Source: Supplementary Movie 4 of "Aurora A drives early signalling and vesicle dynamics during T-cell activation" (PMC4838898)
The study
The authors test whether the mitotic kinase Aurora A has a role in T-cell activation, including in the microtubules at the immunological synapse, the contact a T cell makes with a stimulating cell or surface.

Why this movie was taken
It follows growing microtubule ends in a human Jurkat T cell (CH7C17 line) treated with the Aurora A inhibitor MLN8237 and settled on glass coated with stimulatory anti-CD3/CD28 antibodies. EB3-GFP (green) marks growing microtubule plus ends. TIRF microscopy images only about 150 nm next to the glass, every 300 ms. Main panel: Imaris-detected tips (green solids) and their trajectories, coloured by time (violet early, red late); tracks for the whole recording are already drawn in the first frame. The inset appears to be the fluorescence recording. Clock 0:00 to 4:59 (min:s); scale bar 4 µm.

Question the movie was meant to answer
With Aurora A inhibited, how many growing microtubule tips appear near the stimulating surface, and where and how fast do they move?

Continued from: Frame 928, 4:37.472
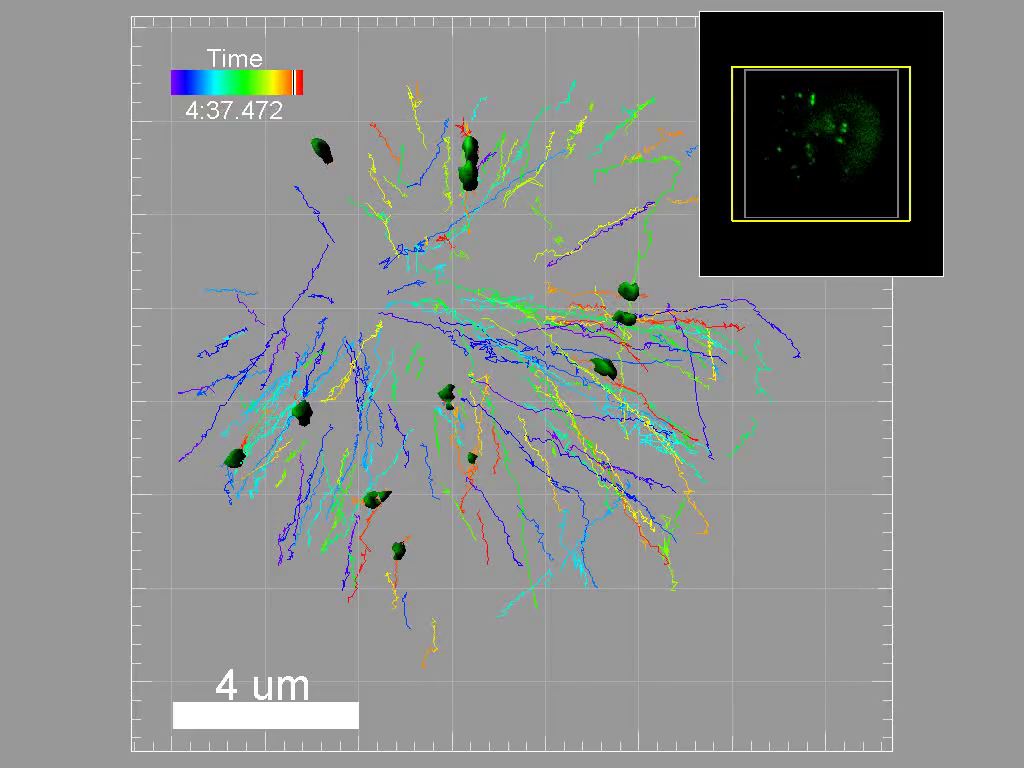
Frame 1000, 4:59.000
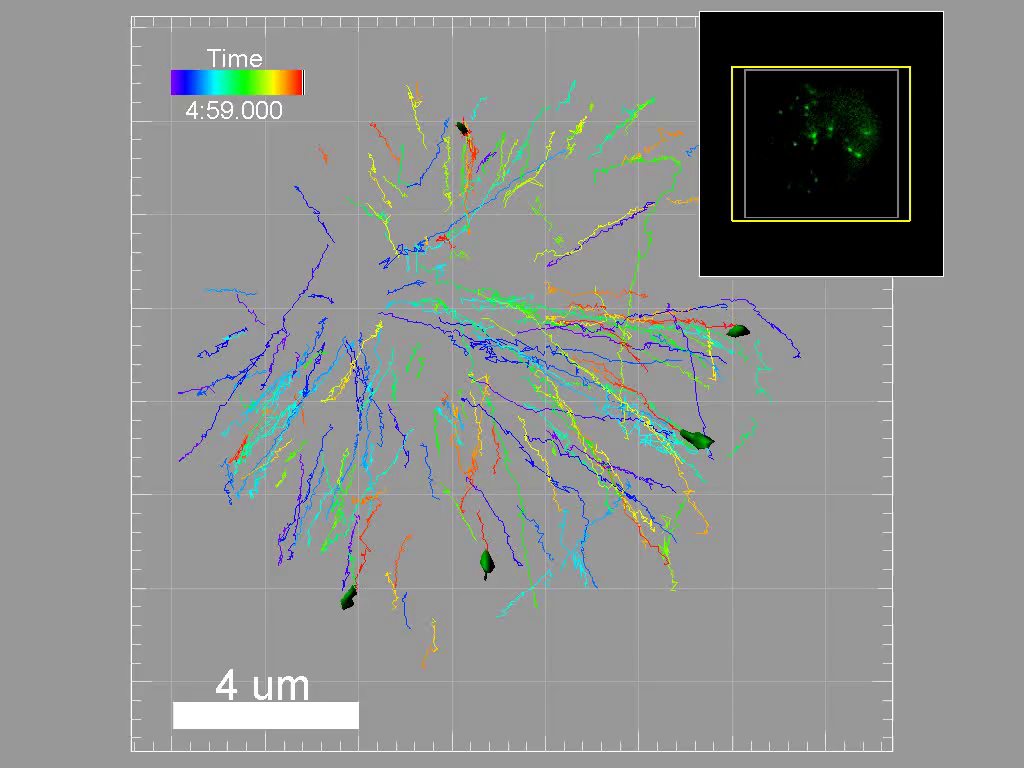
A long-stalled microtubule restarts, showing that growth at the edge of the synapse can still recover as the recording ends. Opposite the diffuse EB3-GFP, the end that had hardly moved brightens around 4:40 and then runs about 2 µm to the margin at roughly 0.1 µm/s, so its stall was reversible rather than a dead end. Another end in that half flickers and is lost.

Detected ends fall from about 12 to five. The decline is probably overstated: at 4:59 the inset still shows bright comets that are not drawn, at the shifted centre and beyond it, perhaps because tracks starting this late are too short to be kept.

On the diffuse side, one end dims and stalls around 4:41–4:45, then runs to the margin at about 0.14 µm/s, as if its cap is rebuilt. Its neighbour is undetected at 4:52 and 4:55, then reappears ahead at a position matching steady growth of 0.11 µm/s. Beyond the centre, two ends become one that creeps outward at about 0.06 µm/s and shrinks, suggesting fading growth.

Presumably with Aurora A inhibited, radial growth, pausing and recovery all persist; whether ends are fewer or slower than normal needs the control.

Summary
EB3-GFP marks microtubules that are polymerising just beneath the T cell's stimulated membrane. Tips mostly move outward from a sparse centre, consistent with an organiser, probably the centrosome, lying above it. At 0:00 nine tips are drawn on both flanks of the contact, about half the comets visible; by 0:04 there are about 15. Until about 0:55 the number stays near 14 while individual tips turn over: some end at the margin, others near the centre, and new ones start beside the centre or farther out. From 0:55 to 1:10 EB3 gathers at the centre while drawn tips dip to about six; the array then refills. It thins and refills again several times, with five at 1:25 and peaks of 16–18 between 1:42 and 2:20. Meanwhile the focus of the radial paths shifts about 2–3 µm toward the side with a crescent of diffuse EB3-GFP, and the opposite half drops from about five tips to one or two after 2:20. Five tips are drawn at 4:59, although the inset shows more comets, so growth persists. The EB3 signal fades through the recording, so bleaching may contribute to the late decline.

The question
The movie alone describes the growing tips but cannot show what Aurora A inhibition changes. About 5–18 tips are drawn at once, with a median of 11; dim, central, early and late comets are missed. Tips move outward along radial paths, and a few follow the margin (0:20, 2:01–2:25). Most moving tips grow at 0.07–0.15 µm/s, with slow ones near 0.04 and brief runs up to 0.25. Measured the same way, the control partner movie has more than twice as many tips (median 25) that move faster (median net speed about 0.15 against 0.09 µm/s), from a centre that stays bright throughout. A mouse T-cell pair points the same way: about 7 tips in the Aurora A-deficient cell against 19 in its control. These differences favour this being the inhibited cell and suggest that Aurora A activity supports the number and speed of growing ends, without being needed for growth or radial order. A review likewise reports that loss of Aurora A activity reduces microtubule growth from the polarised centrosome but not its polarisation (PMC5992405). Each comparison here rests on one cell per condition, and EB3 level and closeness to the glass also affect detection, so many cells are needed.

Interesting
First, the centre of the array moves. Paths from the last two minutes converge about 2–3 µm from the early focus, while the crescent's outer edge hardly moves; in the control cell the focus shifts by less than about 0.8 µm. The organiser may be migrating within the contact, which would help explain why one half empties. Confidence is moderate for the shift, low for the cause and for any link to Aurora A. Imaging a centrosome marker with EB3 would test it.

Second, EB3 gathers at the centre in bouts (0:55–1:10, about 1:30), after which tips appear around it. This could be bursts of nucleation, or the organiser rising and falling within the TIRF layer. Confidence is moderate for the bouts, low for the cause. A centrosome marker imaged at two penetration depths would separate these.

Third, some tips barely move yet keep or regain EB3, for example near the margin around 0:40. One that flickered in place for 19 s before 4:37 then ran to the margin. They may grow against a barrier, be carried inward by actin flow as fast as they grow, or pause and be rescued; in other Jurkat cells, KIF21B can pause growing ends, and growth can restart when it leaves (PMC7817182). Tips also reuse paths, notably beyond the centre (3:53–4:37), which bundles or repeated rescue could explain. Confidence is moderate for the behaviour, low for the cause. Imaging EB3 with tubulin, actin and KIF21B would help.

